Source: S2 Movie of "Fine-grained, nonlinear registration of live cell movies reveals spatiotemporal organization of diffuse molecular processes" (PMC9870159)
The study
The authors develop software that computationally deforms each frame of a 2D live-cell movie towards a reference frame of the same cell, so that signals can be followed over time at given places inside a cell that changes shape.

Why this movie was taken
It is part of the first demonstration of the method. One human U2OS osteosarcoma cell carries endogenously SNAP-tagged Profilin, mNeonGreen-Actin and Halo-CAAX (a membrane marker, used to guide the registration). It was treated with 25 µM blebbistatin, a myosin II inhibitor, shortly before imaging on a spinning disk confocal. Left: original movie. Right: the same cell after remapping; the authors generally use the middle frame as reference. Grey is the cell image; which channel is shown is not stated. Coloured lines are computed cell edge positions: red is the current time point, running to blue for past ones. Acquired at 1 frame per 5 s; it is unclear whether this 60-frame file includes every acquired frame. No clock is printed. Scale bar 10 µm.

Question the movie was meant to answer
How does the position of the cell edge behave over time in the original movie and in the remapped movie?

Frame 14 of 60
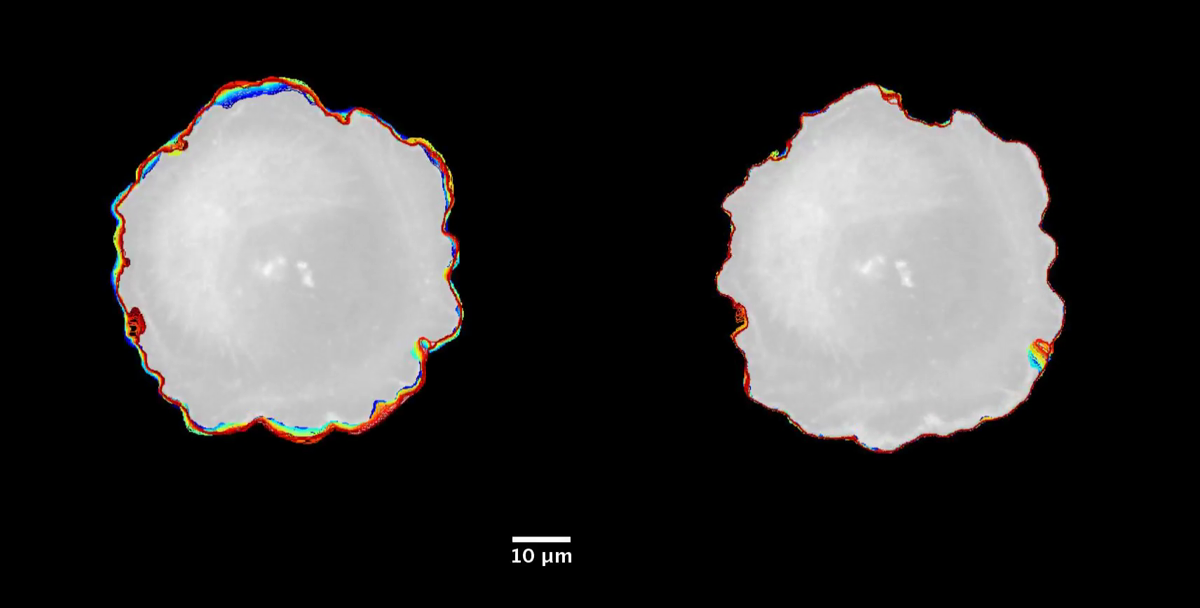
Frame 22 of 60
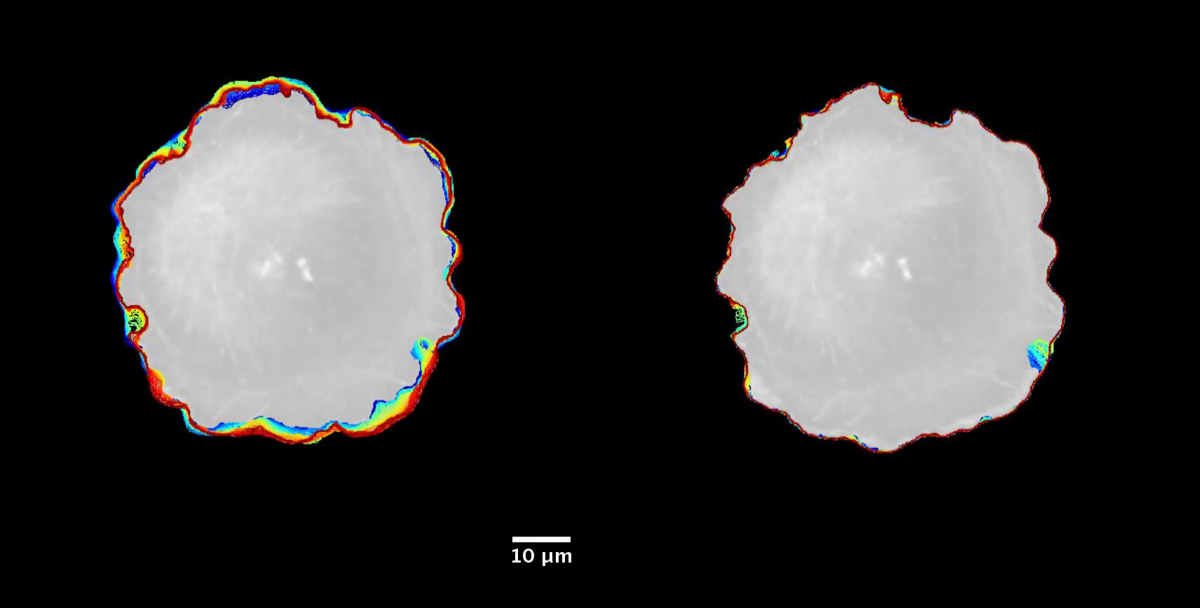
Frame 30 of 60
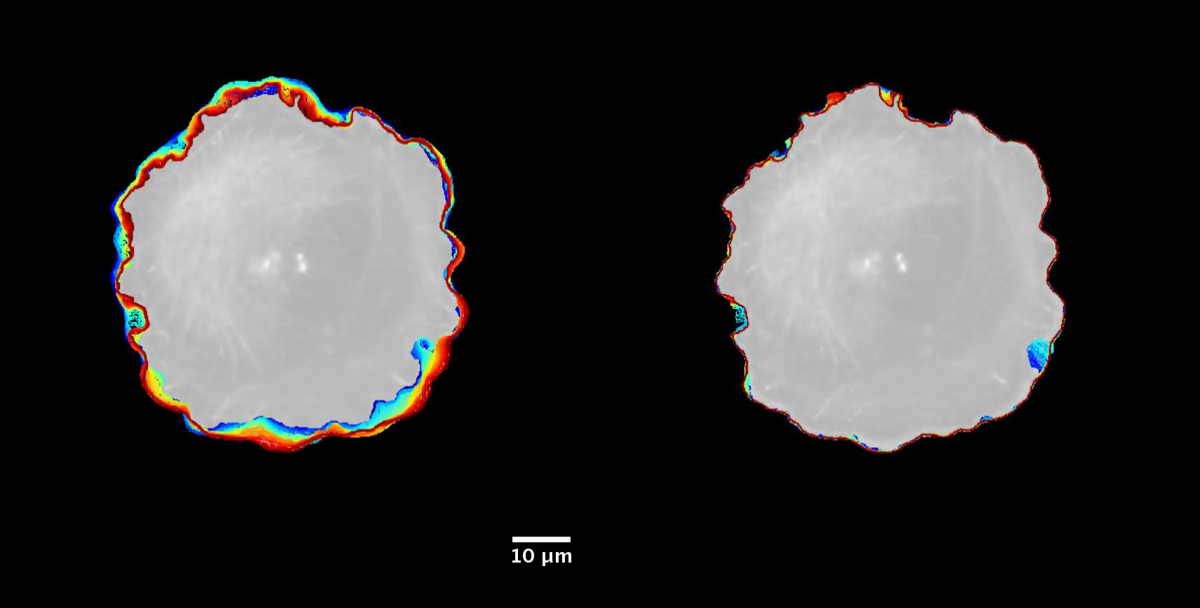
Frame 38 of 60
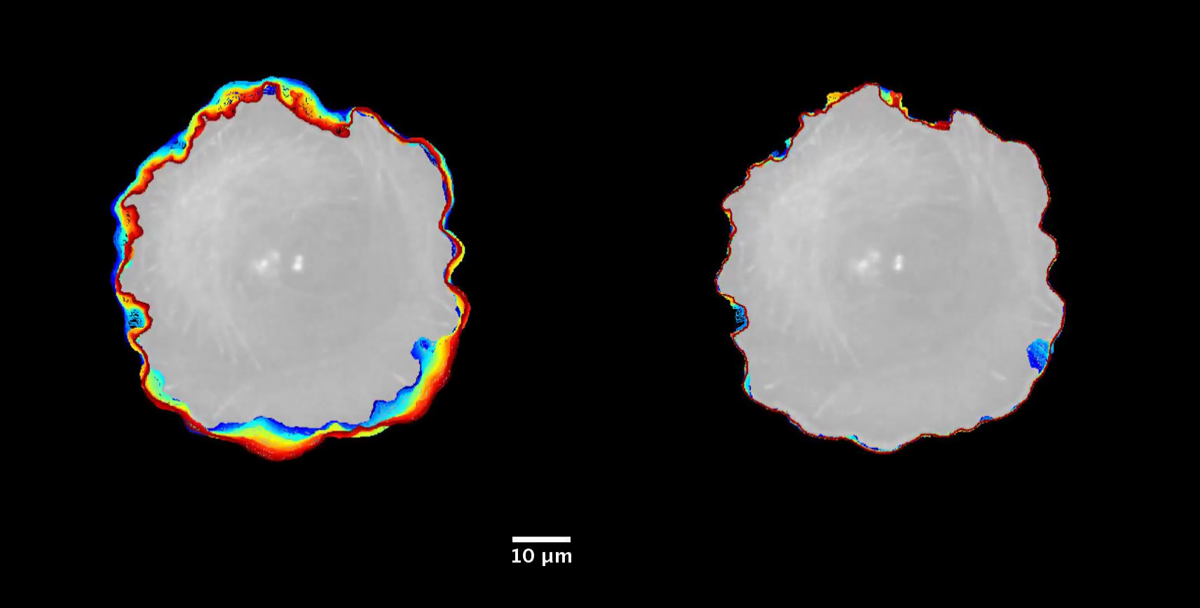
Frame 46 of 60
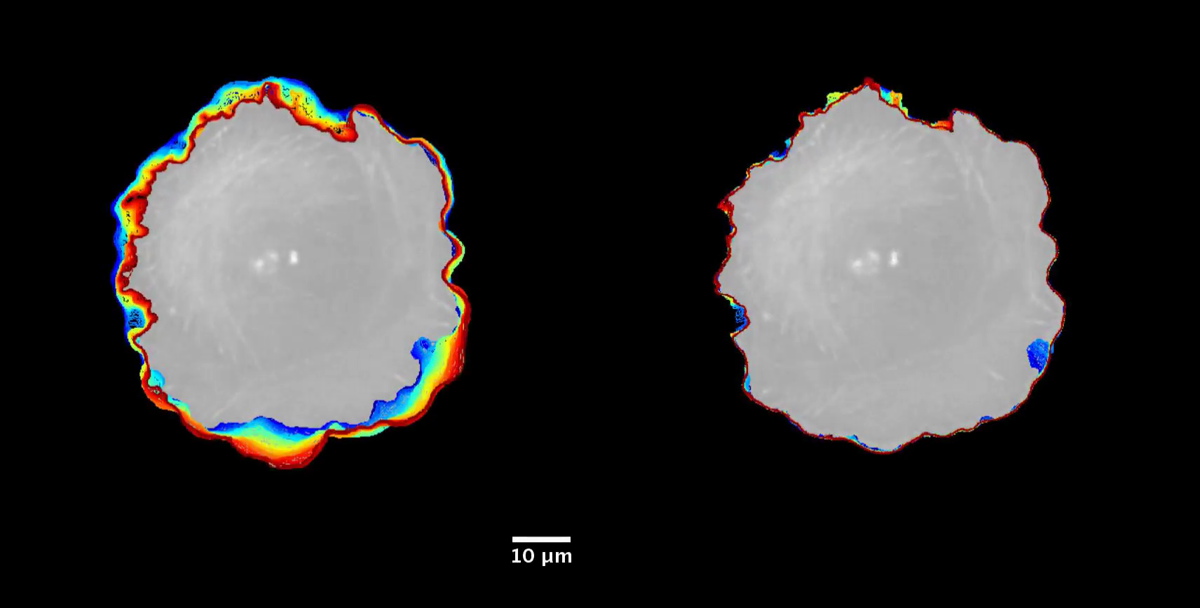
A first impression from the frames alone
Near-balanced exchange of spread area during symmetry breaking under a myosin II inhibitor. Seen: lower-margin growth and upper/left withdrawal run together for most of the movie. The notes measure about 250 µm² gained and 290 µm² lost, so total area changes by only about 2%. Established: membrane tension or a limited pool of actin and its regulators can couple distant edges, and blebbistatin should weaken rear contraction. Inference: protrusion on one side may cause collapse on the other through a shared limit, so a round cell could polarise with little myosin II activity. Alternatively, drug inactivation by blue light lets contractility return. The early order (left withdrawal and crest stall near the lower surge) does not settle which side leads.

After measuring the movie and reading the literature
Front gain and rear loss briefly balance
In the one filmed cell that changed from round to having a front and a back under a myosin blocker, the area gained in front matched the area lost behind for about eleven of 21 minutes, and then the front nearly stopped while the rear kept shrinking.

Cause cannot be tested here: the movies hold no readout of membrane tension, free actin or myosin, and only one cell is followed through polarisation with a measurable edge. What follows is description, plus a fluctuation test.

That cell begins as a round disc and ends with a broad lamella below and a ragged retraction-fibre margin above-left. On S1 Movie, the same cell without painted lines, 241 µm² are gained and 303 lost by frame 60, so the first reader's totals hold approximately. 'Balanced' does not hold throughout. In frames 1-10 both sides spread; in frames 10-41 front and rear change by +195 and -193 µm²; in frames 41-60 the front adds about 16 while the rear loses about 99. At about 21 s per displayed frame, inferred from Fig 1, balance lasts about eleven minutes. Neither side clearly leads.

With slow trends removed, front and rear rates anticorrelate at zero lag (r=-0.54), and total area varies less than independent sectors would give. Jitter of the image could mimic this. Interior fibres share little frame-to-frame motion, removing it leaves -0.51, and injected jitter is detected, so jitter probably explains a minority in this cell.

Several results speak against a special link between this front and this rear. Every opposed split of the cell gives a similar value. The late frames are weaker and inconsistent. A second drug-treated cell, S3, gains 214 and loses 54 µm², hence no balanced exchange, yet when sampled every three or four frames it also shows opposed-half anticorrelation; at full rate it does not. Fast compensation is therefore seen in 2 of 2 cells at comparable sampling, with jitter tested in only one, and it does not account for polarisation. A shared limit may contribute, but one polarity event acting on both edges, with or without returning myosin activity, serves as well.

Polarisation under this drug is expected: the authors applied blebbistatin to induce it. Fig 1c shows the edge map and Fig 7a times the event at 150-250 s, agreeing with our onset. Figs 3 and 5 and S1 Fig add no area data, and the rebuttal calls this a single example. The nearest opened paper, PMC3086868, already reports constant area in keratocytes and models a shared tension. What is left is the area time course of one U2OS cell: a modest new case of a known kind, and the cited Lomakin 2015 paper, which could not be opened, may cover it.

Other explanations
1. Front growth and rear collapse both started by one polarity event, without mutual causation: about 0.5. For: unbalanced start and end, S3 has fast coupling without exchange. Against: nothing direct.
2. Residual stage, registration or whole-cell wobble producing the zero-lag fluctuation: about 0.25 for the fluctuation part, <0.03 for net change. For: equal r on every axis, interior-edge r 0.31 in x, S3 not testable for jitter. Against: partial r -0.51 and the injection control.
3. Return of myosin II by light inactivation of blebbistatin, adding rear contraction: about 0.25, not exclusive. For: continued late rear loss, bright bundles; blue-light sensitivity in abstract PMC4886532. Against: no myosin readout, no unilluminated control.
4. Threshold or bleaching: <0.05.

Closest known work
Nearest opened: PMC3086868 (passages): keratocytes keep constant area; model with globally equal membrane tension and actin monomer; blebbistatin raises area. Same: constant area and shared limit. Differs: already motile cells. 
PMC5206284 (passages): model of lamellipodial fragments breaking symmetry with a size limit coupling opposite edges; cites Yam 2007, blebbistatin lowering keratocyte initiation from 45 to 10%. Differs: a model, needs myosin. 
PMC5863766 (opened, few hits): front- or rear-driven initiation by cues.
Not opened: PMC4900667 (abstract; tension as long-range inhibitor of actin assembly), PMC6863396 (abstract; tension and rear retraction), Lomakin et al. 2015 Nat Cell Biol (cited by the source as its protocol; title in a reference list; not found in searches), which may already contain such data.
Left as new: only the time course of area gain and loss in this one U2OS cell.

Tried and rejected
S2 itself not used: painted lines cover the margin. Jitter-corrected masks raise the anticorrelation (-0.66; up to -0.95 in the lower-arc frame), as estimate noise alone would, so not used. Smoothed r (about -0.73) not relied on. My first reading that S3 lacks the coupling was a sampling effect and is withdrawn. The idea that coupling is particular to symmetry breaking is rejected by S3 and by the axis test. S7 post has no front-rear correlation on the fixed sectors (r=0.04) though some split axes reach -0.48 to -0.52. Drift as source of net change rejected. First jitter script failed.

